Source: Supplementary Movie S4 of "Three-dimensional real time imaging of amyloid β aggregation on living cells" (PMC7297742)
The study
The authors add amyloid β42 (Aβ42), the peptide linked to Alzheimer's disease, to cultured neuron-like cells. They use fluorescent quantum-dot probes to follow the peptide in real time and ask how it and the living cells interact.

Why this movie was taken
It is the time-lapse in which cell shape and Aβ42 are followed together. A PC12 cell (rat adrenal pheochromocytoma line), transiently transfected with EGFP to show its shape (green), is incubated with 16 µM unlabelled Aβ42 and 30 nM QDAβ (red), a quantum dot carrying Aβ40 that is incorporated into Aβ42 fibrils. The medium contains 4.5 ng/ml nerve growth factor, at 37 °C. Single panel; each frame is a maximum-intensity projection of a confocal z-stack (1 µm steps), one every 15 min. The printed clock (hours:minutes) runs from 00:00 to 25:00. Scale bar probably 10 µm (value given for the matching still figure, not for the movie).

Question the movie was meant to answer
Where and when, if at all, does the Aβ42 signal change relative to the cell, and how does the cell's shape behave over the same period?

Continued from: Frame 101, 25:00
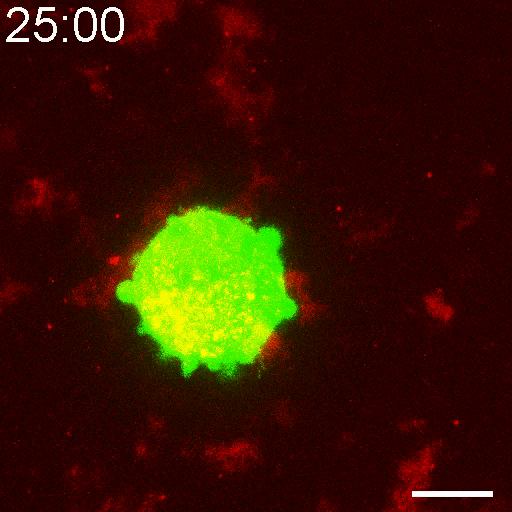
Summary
Soluble Aβ42 can assemble into fibrils that take up QDAβ, so growing aggregates appear as bright local signal. Until about 08:30 the PC12 cell shuttles along its axis. Actin-rich fans and growth cones form at one pole, then collapse as the other takes over, and the body is repeatedly drawn into its own processes (02:15–02:30, 08:15–08:30), probably by actomyosin pulling against anchored tips. The cell first excludes QDAβ, but points collect in the neurite swelling by 00:45 and at the former-rear pole by 01:00–01:15, consistent with binding or endocytosis. Neighbours without EGFP, seen first as shadows, also become labelled.

Between 08:30 and 09:30 the cell loses both poles and rounds up. It then barely travels, but keeps making bumps, probably blebs, and brief fans reaching up to about 9 µm (11:45), so it is probably alive though unable to sustain a front. A faint deposit touches its margin at 11:00. A wedge builds up beside it from 17:30, a third deposit arrives abruptly at 22:15, and loose strands reach it by 25:00, making a patchy surround.

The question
The movie answers where and when clearly, but cause only partly. QDAβ over the body rises from about 0.8 times the medium at 00:00 to 1.7 by 05:15, 2.3 at rounding and about 3.5 by 16:30, then roughly plateaus. Outside, it collects along parts of the margin, mostly after 17:30, while substrate deposits multiply. Over the same period the cell goes from motile and process-bearing to rounded by 09:30, and it stays so. Margin deposits therefore did not trigger rounding. Cell-associated QDAβ came before it, however, and soluble oligomers are unseen, so an Aβ42 effect remains possible. The authors' caption for their 3D rendering links surface aggregation to active protrusion; in this projection the side with the most fans after rounding is among the last to gain deposits, so that link is not evident here. One cell, with no peptide-free control here, cannot settle this.

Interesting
First, the cell repeatedly swaps its front between opposite poles before 08:30. Rac-driven protrusion at the two ends may compete, with neither stabilised at this NGF dose. The reversals are certain; the mechanism is a guess. A Rac activity biosensor, varied NGF and peptide-free controls would test it.

Second, rounding lasts over 15 hours without division while the cortex stays active. Excess RhoA/ROCK contractility or weakened adhesion could explain this; ordinary mitosis is unlikely. In the authors' companion movie a PC12 cell in Aβ42 rounds and later respreads, so rounding can be reversible. Endothelial cells nearly stop moving after about 10 hours in Aβ42 but stay active without it (PMC8685982). I am confident of the persistence, not the cause. ROCK inhibition, paxillin and DNA labels, and viability dyes could separate these, together with Aβ-free cells imaged equally to exclude light damage.

Third, the QDAβ crescent turns around the rounded body while margin deposits stay put, then holds one side from about 21:15. This suggests two pools, probably endosomal peptide and extracellular aggregate, and perhaps a cell whose rotation is finally braked by deposits. Confidence is moderate for the pools and low for the brake, because projection mixes depths. Single z-slices, a nuclear label, lysosome markers and quenching of surface QDAβ would test it.

